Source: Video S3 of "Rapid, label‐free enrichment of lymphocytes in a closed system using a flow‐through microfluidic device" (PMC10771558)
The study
The authors build a controlled incremental filtration (CIF) device that sorts human blood cells by size. In each element, a central (retentate) channel is separated from two side (filtrate) channels by rows of filtration gaps, and a little fluid is siphoned through each gap. 'Separator' elements come first, then 'concentrator' elements. A 3-roller peristaltic pump drives the flow.

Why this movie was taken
The pump produces pressure pulses, so bottles of different volumes were tested as pulse dampeners at the device input. Here a 5 mL dampener is attached. A dilute red blood cell suspension is pumped at 5 mL/min. Unstained cells, greyscale; concentrator and separator elements are shown in turn at different magnifications. A green arrow may mark a place of interest. Channels are about 140 µm deep; frame interval and scale bar are not given.

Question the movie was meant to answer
With a 5 mL dampener, how do the cells move in the central and side channels over time, and is the flow steady or does it vary?

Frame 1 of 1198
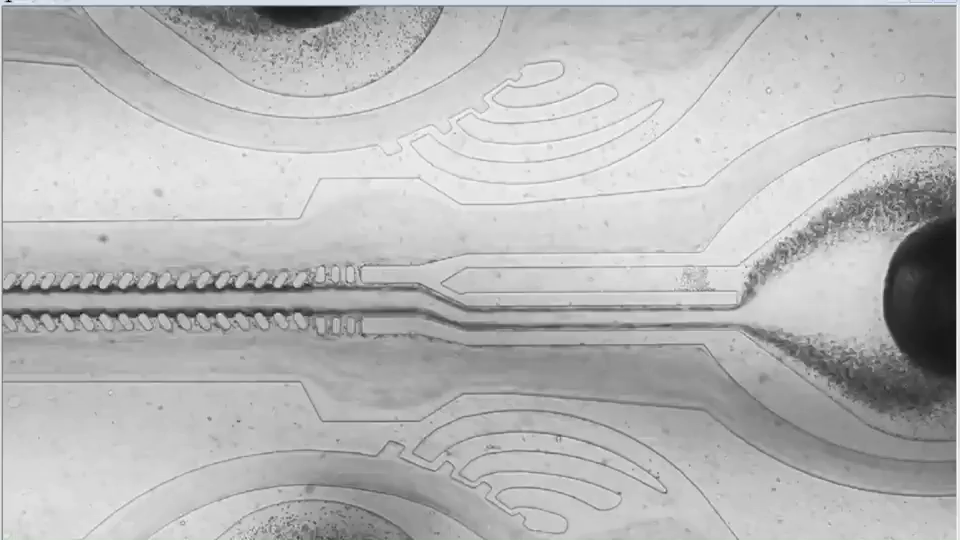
The system is a suspension of human red cells, sorted by where the flow carries them. Red cells are flexible discs about 8 µm across and 2 µm thick. At each gap between the posts, a thin layer of fluid next to the wall is siphoned into the side channels. A cell whose centre lies beyond that layer stays in the central channel, so repeated siphoning leaves retained cells crowded along the gaps. Each pump roller makes pressure surge and sag. The air in the 5 mL bottle should act as a compliant cushion, much as elastic arteries smooth the heartbeat, and the movie tests whether it is enough.

Here the retained red cells form two dense bands against the post rows, with a paler, cell-poor core between them, while the side channels hold only faint streaks. This looks like the downstream end of a concentrator, though that is my inference. The bands persist through the narrow exit, then spread as two plumes around the outlet port, where individual cells become visible, probably because they slow down or settle there. Separation is therefore established, with most visible cells retained. One frame cannot show whether flow is steady; pulsing should appear as cells slowing, stopping or reversing, or as bands changing width.

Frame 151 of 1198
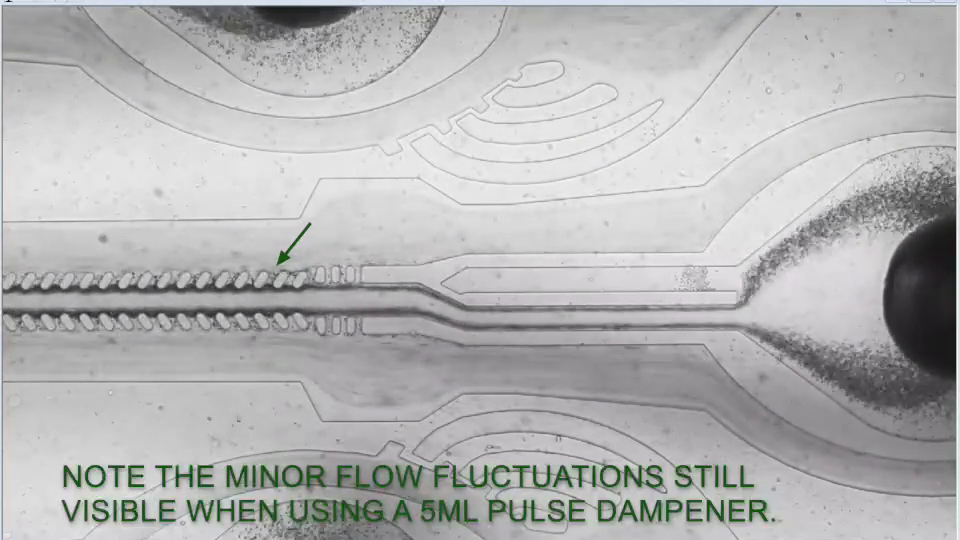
The red cells keep leaving as two bands around a cell-poor core, but the flow that holds them there pulses. About every 31 frames (darkest near frames 25, 57, 83, 115 and 145) cells surge from both bands into the filtration gaps, then the gaps clear again. The surge hardly shows upstream and is strongest in the last several slanted gaps, where the authors' arrow points. The caption confirms my guess that this is a concentrator and calls these fluctuations minor.

With each surge the bands in the exit shift slightly outward, and the outlet plumes shift and change density with the same rhythm. Both fit a brief rise in the share of fluid drawn off at each gap, which strips the clear layer between band and wall. The neighbouring element's outlet pulses with the same period, so the source is shared, most probably the passing pump rollers. Purely viscous flow through rigid channels would keep that share fixed as the pump sped up and slowed, so something compliant, such as the tubing or outlets, probably lets central and side streams respond differently. The 5 mL cushion therefore weakens the pulse at most: it is still large enough to move cells, but the bands re-form each time.

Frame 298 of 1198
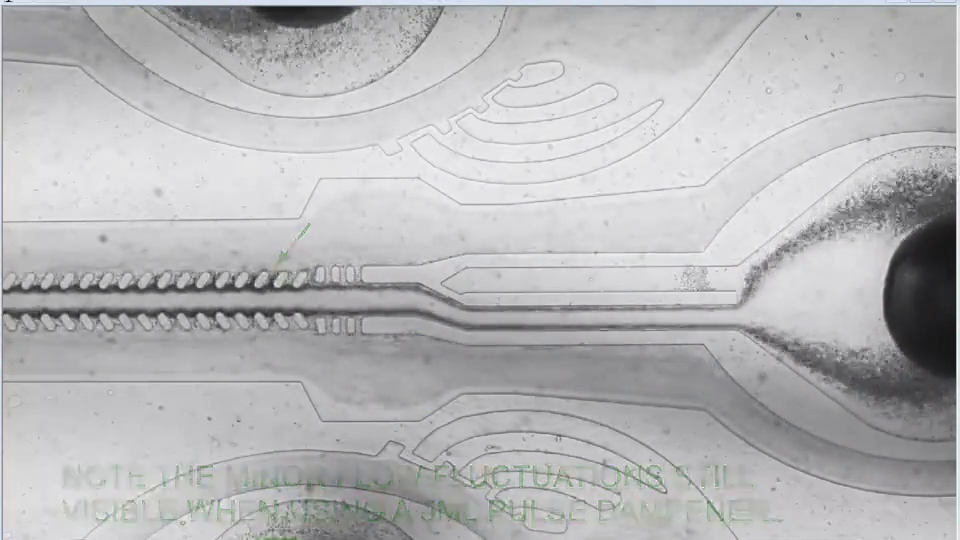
The red cells are still being retained and concentrated, and the pulse goes on without fading or growing. Cells fill the last gaps again near frames 177, 207, 237 and 269, the same interval as before, and the gaps pale in between. Both bands return to the same place after each surge and none of the dark material crosses into the cell-poor core, so retention recovers within every cycle. The side channels stay pale overall, with faint streaks that come and go. The hazier lower side channel may carry more escaped cells, though uneven lighting could do the same.

The regular return points to an external driver rather than to random crowding or clogging, which should give irregular timing. The share of fluid drawn off at each gap is therefore steady only when averaged over a cycle: it probably rises briefly with each surge, pulling the inner edge of the cell-rich layer outward. My earlier viscosity argument needs a caution, since inertia could also matter at 5 mL/min, although the neighbouring elements seen here divide that flow.

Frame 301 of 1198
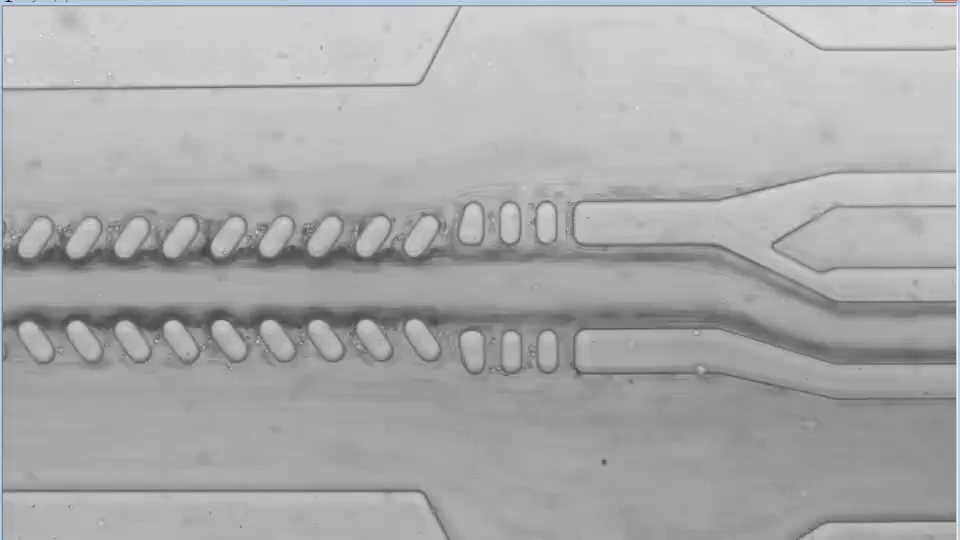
The red cells are still being concentrated, and the cut to a closer view of the same last gaps shows where retention is imperfect; the change of scale is not a response of the flow. The two bands lie densest along the inner tips of the slanted posts, then become narrower and paler past the last of them, and follow the bend without mixing into the core.

Separate cells now resolve in most gaps of both rows, while the bands look smooth. Cells in the gaps are probably slower, whereas band cells blur together because they move fast or are crowded. Faint streaks just outside the upper post row suggest that some cells slip through into the filtrate, which is plausible for thin, flexible discs and would be favoured by the surges already seen in these gaps.

This brief view is too short to contain a whole pulse, so it shows where cells enter the gaps but not the cycle itself.

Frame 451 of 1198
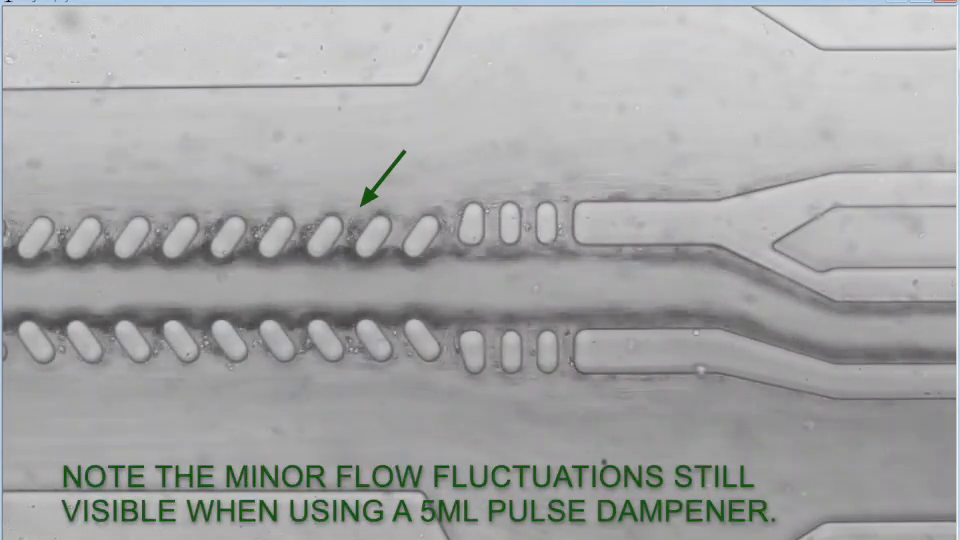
The red cells surge into the filtration gaps and are cleared from them in a regular cycle, while most stay in two bands around a clear core. In both post rows the gaps darken together near frames 327, 357, 391 and 419 and again at the end of this interval, about every 31 frames. Each surge is abrupt and the clearing that follows is slower. The same beat in both rows means the pressure across all these gaps changes together, as a pump pulse should make it.

The cells travel one way on average. The darkening starts at the band and reaches the outer ends of the gaps about 5 frames later, and the inner ends clear first. Cells are therefore carried out toward the side channels rather than drawn back, so each surge probably costs some retained cells. As the surge begins, the bands past the last gaps move outward by one or two per cent of the exit channel's width and then return.

By the end the gaps are darkly filled and the band bulges into them: this is another surge, not a slow phase. A few specks beside the lower posts keep their place and are probably stuck cells or debris. I can follow the packet of cells but not single ones, so whether any one cell briefly reverses remains open.

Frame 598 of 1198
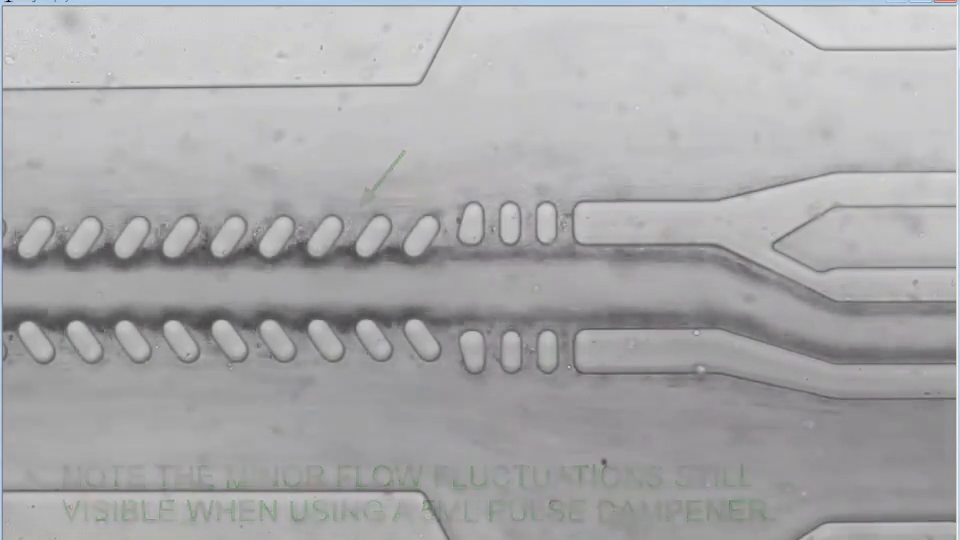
The red cells go on pulsing into the gaps at the same interval, darkest near frames 453, 479, 509, 541 and 573, with no lasting change in band path or width as the bands round the exit bend. Surges neither grow nor fade, so nothing is accumulating in the gaps and the gaps stay open. A few specks at the tip of one lower post stay put through every cycle and are probably stuck cells or debris.

The pulse is the main reason cells enter the gaps in bursts, because both rows fill in step. Crowding may help: in dense, sheared suspensions red cells collide and push one another sideways, which would keep some at the edge of the siphoned layer, ready to be taken when that layer briefly thickens. Crowding alone would not keep time.

At the end fewer distinct cells show in the gaps because the last surge has passed and they have cleared. The 5 mL cushion thus leaves a regular disturbance that the concentrator survives, probably at the cost of a small pulsed leak.

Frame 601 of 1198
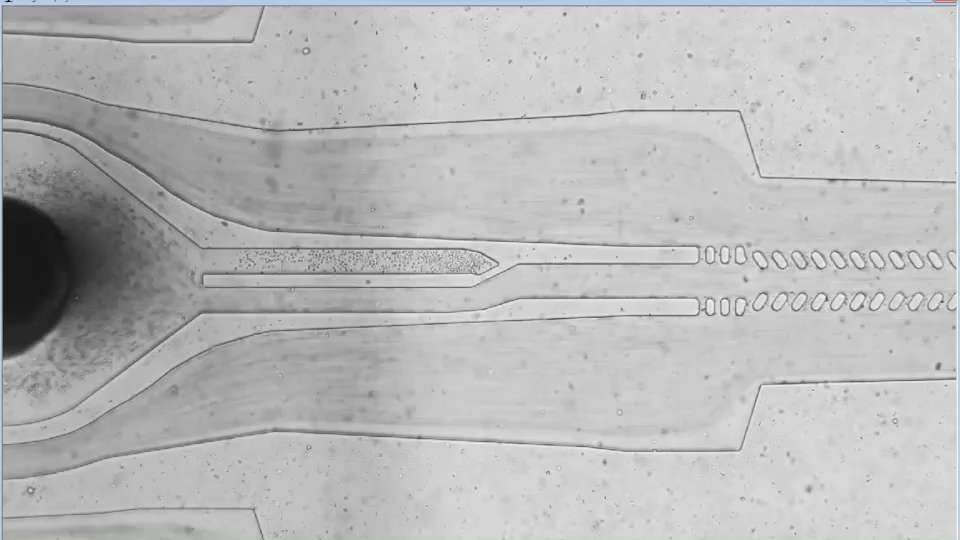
The movie cuts from the concentrator to what is probably the downstream end of a separator, where red cells behave differently: rather than crowding along the posts, they spread through both the side channels and the central channel, which is only slightly paler and has no wall bands. The fraction of flow drawn through each gap sets the size that is retained, and cells below it are shared between filtrate and retentate according to the flow each receives (PMC9376077). A separator therefore probably draws off enough at each gap for cells this small to enter the filtrate while larger ones would be retained. The posts lean the opposite way and the port lies beyond the last of them, so flow probably runs toward the port.

The red cells that stay in the central stream reach this port, where they form a grainy cloud. Others sit as distinct dots in a blind side pocket, probably settled in still fluid, so they say little about flow in the main channels. The change reflects a new location, not a response to the pump, and this brief view cannot show pulsing.

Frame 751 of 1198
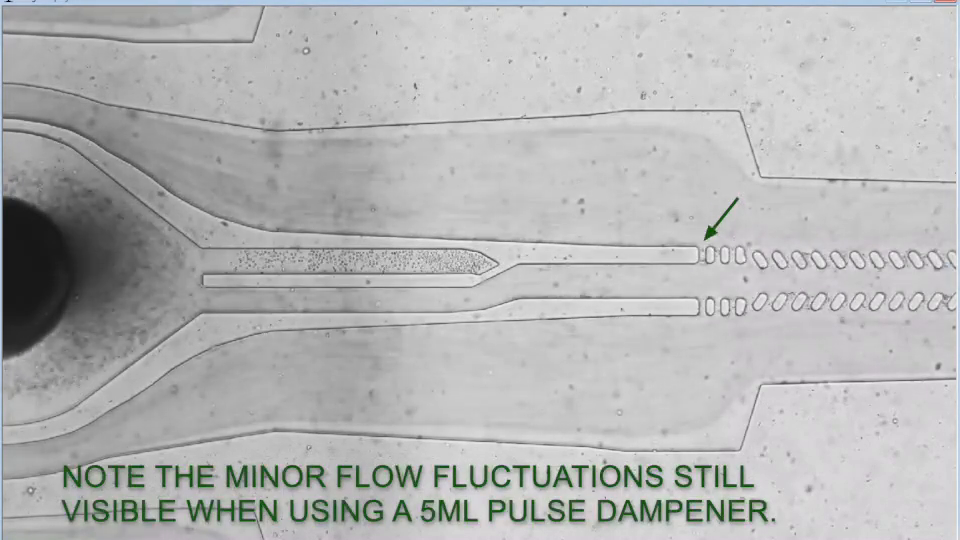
The red cells keep dividing between the streams, and the caption confirms my guess that this is a separator. Faint, changing streaks persist in both side channels and no dark bands form along the posts, as expected if cells this small mostly follow the siphoned fluid. The rest stay with the central stream and reach the port, where the cloud keeps its shape while its grain changes, so cells are probably moving through it.

The pump pulse reaches this element too. The last short-post gaps, where the arrow points, darken with cells in both rows near frames 619, 651, 681, 715 and 745, about every 31 frames, as in the concentrator. The effect is small and confined to the last few gaps; the side channels show no comparable swing. With no dense band against the posts, a brief rise in siphoning finds few cells to pull in, which probably explains why the same pulse disturbs the separator less visibly.

The cells in the blind pocket keep the same pattern throughout, which supports their being settled. A dead end filled with nearly incompressible fluid would stay still even while the main flow pulses, so they are no test of the dampener.

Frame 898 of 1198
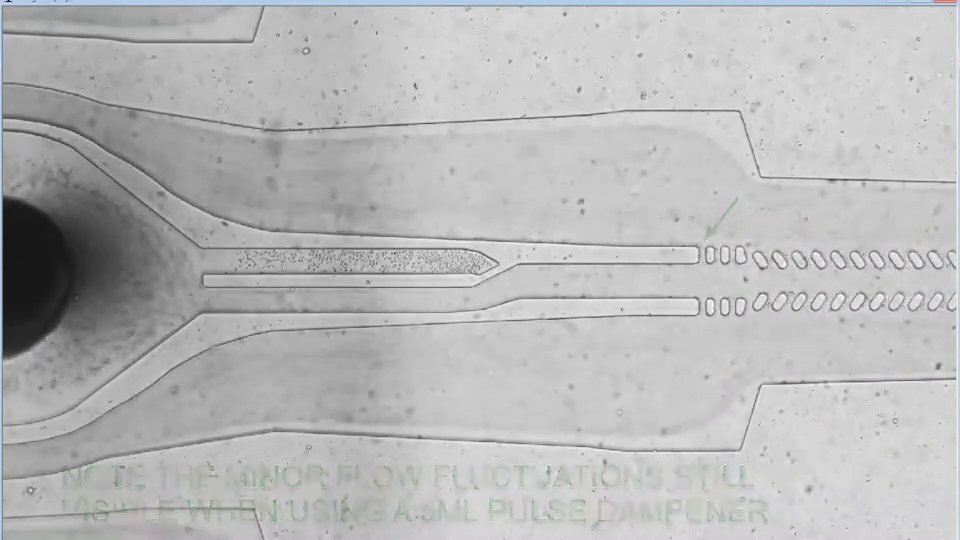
The red cells keep dividing between the side channels and the central stream, with no lasting shift in either path. Just past the step where each side channel suddenly widens, the grey, cell-carrying fluid curves away from the outer corner and leaves it pale. This supports flow toward the port: fluid entering a wider space cannot fill the corner at once, so the corner probably holds slow or recirculating fluid that few cells enter. That pale zone persists, which argues against large, sustained changes in flow.

The pulse continues in the arrowed last gaps, which fill with cells near frames 771, 807, 837 and 865 and clear in between. Specks seen there at one moment and missing at another are therefore largely different moments of a repeating cycle. The gaps show no growing plug. This is the authors' minor fluctuation: brief, regular and local, too small to change how the two streams divide on average.

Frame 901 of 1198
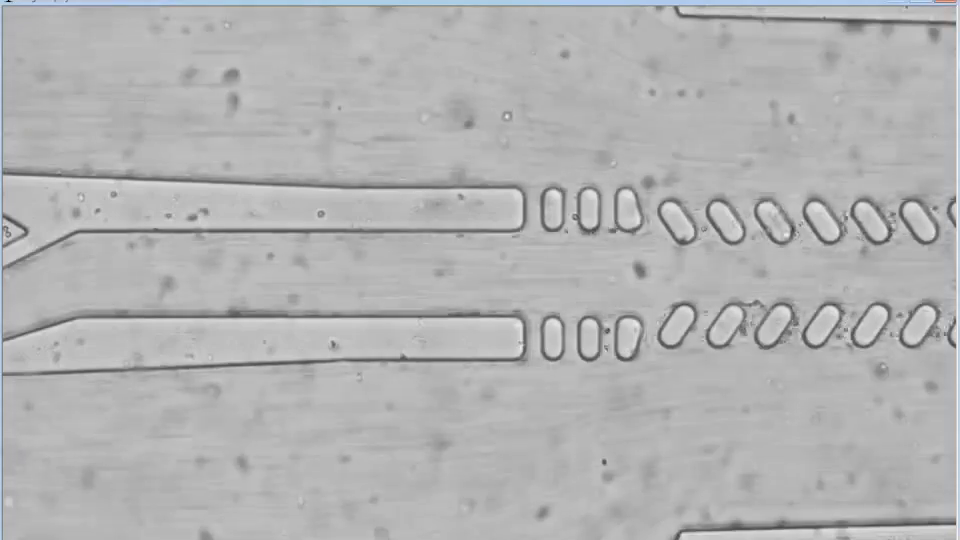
The red cells are still passing through the separator, and the cut to a closer view of its last gaps shows how they divide between streams. Fine streaks, probably cells blurred by fast travel, run along both side channels and the central channel, with similar greyness in each and no dark bands along the posts. Cells too small to be retained should simply follow the fluid, keeping nearly the same concentration on both sides of the gaps, so the side channels probably carry more cells mainly because they carry more fluid.

A few distinct specks sit in the last gaps and against the slanted posts. They may be cells passing slowly, stuck cells or debris, but most gaps look open. Specks over the solid walls cannot be flowing cells. The change of scale is not a flow response, and this brief view is too short to show a pulse.

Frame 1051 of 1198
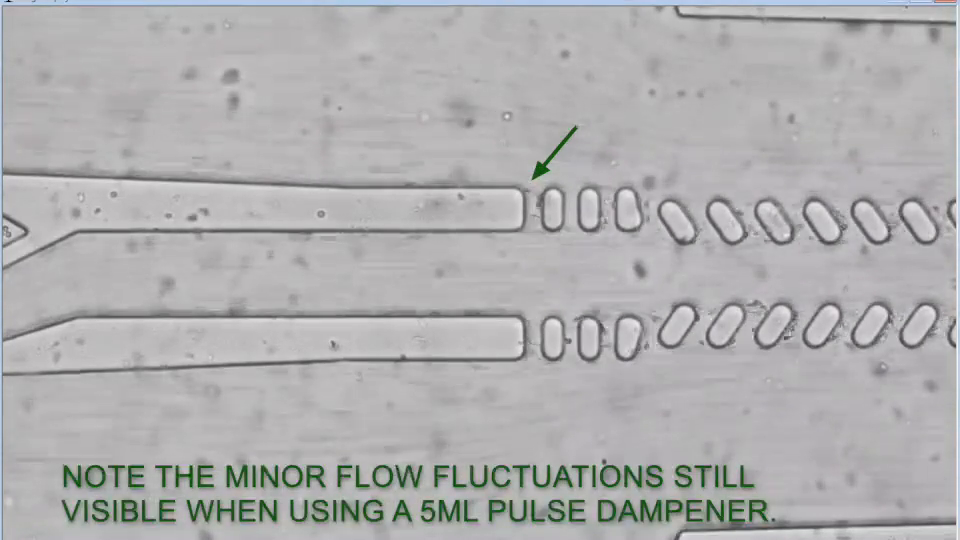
The red cells keep streaming through both the central and side channels of the separator, with no lasting change in how they divide. Fine streaks along all three channels change while the overall greyness stays even, and still no band forms along the posts, which supports cells this small following the fluid.

The last gaps carry the pump's beat. The three short-post gaps on each side fill with cells near frames 923, 957, 985, 1017 and 1041, about every 31 frames, and clear in between without a growing plug. The filling tends to begin at the central-channel end and reach the side-channel end a few frames later, so cells cross outward in small bursts, as siphoning should carry them. Many blurred spots within the channels never move, so they are probably out-of-focus debris or stuck cells, not part of the flow.

Only a small pressure difference between neighbouring channels drives cells through the gaps, so a leftover pulse can change crossing noticeably while the main streams hardly vary. I see no phase in which this filling runs backward, though single cells cannot be followed well enough to exclude a brief reversal.

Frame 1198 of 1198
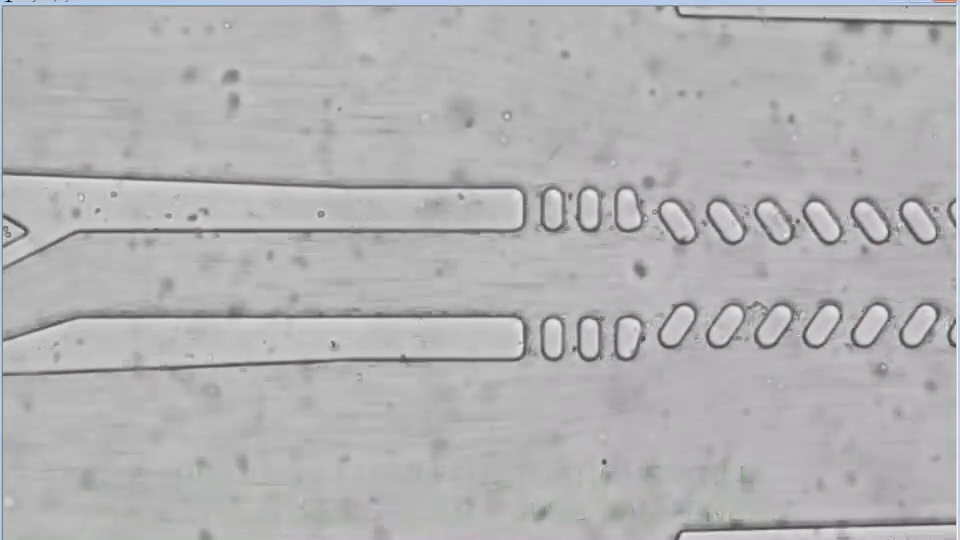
The red cells keep streaming through the separator to the end, dividing between central and side channels without a lasting shift. The last gaps still fill in time with the pump, near frames 1077, 1109, 1137 and 1169, and another filling is starting as the movie ends. Specks that disappear from one gap and appear in the next are cells being exchanged in these bursts rather than building a plug.

Short dark dashes along the central channel's walls come and go. They are probably red cells in the slow layer beside the wall, where drag holds fluid back and cells blur less. Along one wall they become more prominent on roughly the same beat as the gaps, perhaps because stronger siphoning removes the clear fluid that normally keeps cells off the wall.

Across the movie, the 5 mL dampener keeps the average cell paths stable in both element types: banded in the concentrator, evenly spread in the separator. It does not make the flow steady. A pulse recurs every 31 frames or so throughout, strong enough to drive cells into the concentrator's gaps and small in the separator.

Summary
Red cells are sorted by the flow: each gap siphons off a thin layer of wall fluid, and a cell stays in the central channel if its centre lies beyond that layer. In the concentrator (frames 1–598), most visible cells were retained. Repeated loss of fluid crowded them into two dense bands along the posts around a cell-poor core, which spread as two plumes around the port. About every 31 frames cells surged from the bands into the last several gaps, moved outward through them and were cleared, while the bands in the exit shifted slightly outward and returned. No plug formed.

In the separator (frames 601–1198), cells travelled in both central and side channels without banding, as expected if its gaps draw off enough fluid for cells this small to follow it. The same beat appeared as small bursts of cells in the last few gaps. The switches at frames 301, 601 and 901 are changes of view, not responses. Real times are unknown.

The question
The flow varies, regularly and modestly. With the 5 mL dampener, average paths are stable: two bands in the concentrator's central channel with few cells in its side channels, and fine streaks in all channels of the separator. Around those averages a pulse recurs every 31 frames or so in all four views. In the concentrator it fills both rows of gaps together (for example near frames 327, 357, 391 and 419), and the cells move toward the side channels, so it probably leaks some retained cells. In the separator it is confined to the last gaps. In the paper's companion movies the concentrator's gaps beat at about the same interval with no dampener and with 10 mL, and hardly at all with 30 mL; without a dampener, stretches of the band are swept out into the side channels. This points to the pump, probably each roller passing, as the cause. Single cells could not be followed, so brief slowing or reversal remains unproven.

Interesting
First, the concentrator's leak comes in bursts. The pulse probably raises the share of fluid drawn off at each gap, and thin discs or crowded cells at the edge of the band may be the ones taken. I am confident of the timing and outward movement, less so of how many cells are lost or of any help from shape and crowding. Counting cells in the collected filtrate under pulsed and steady flow, with normal and chemically stiffened cells, would separate these.

Second, some specks stay on the posts while neighbours are exchanged. They could be adhering red cells, perhaps aged or damaged, or simply debris. I am unsure. A red-cell membrane stain would identify them, and a blocking protein coat on the walls would test adhesion.

Third, in frame 898 the outer corner of the separator's widened side channel is pale, and stays so despite the pulse. Slow or recirculating fluid may exclude cells there, or a cell-poor layer from the upstream wall may feed it. I am fairly sure few cells enter. High-speed tracking of tracer beads alongside red cells would distinguish these.

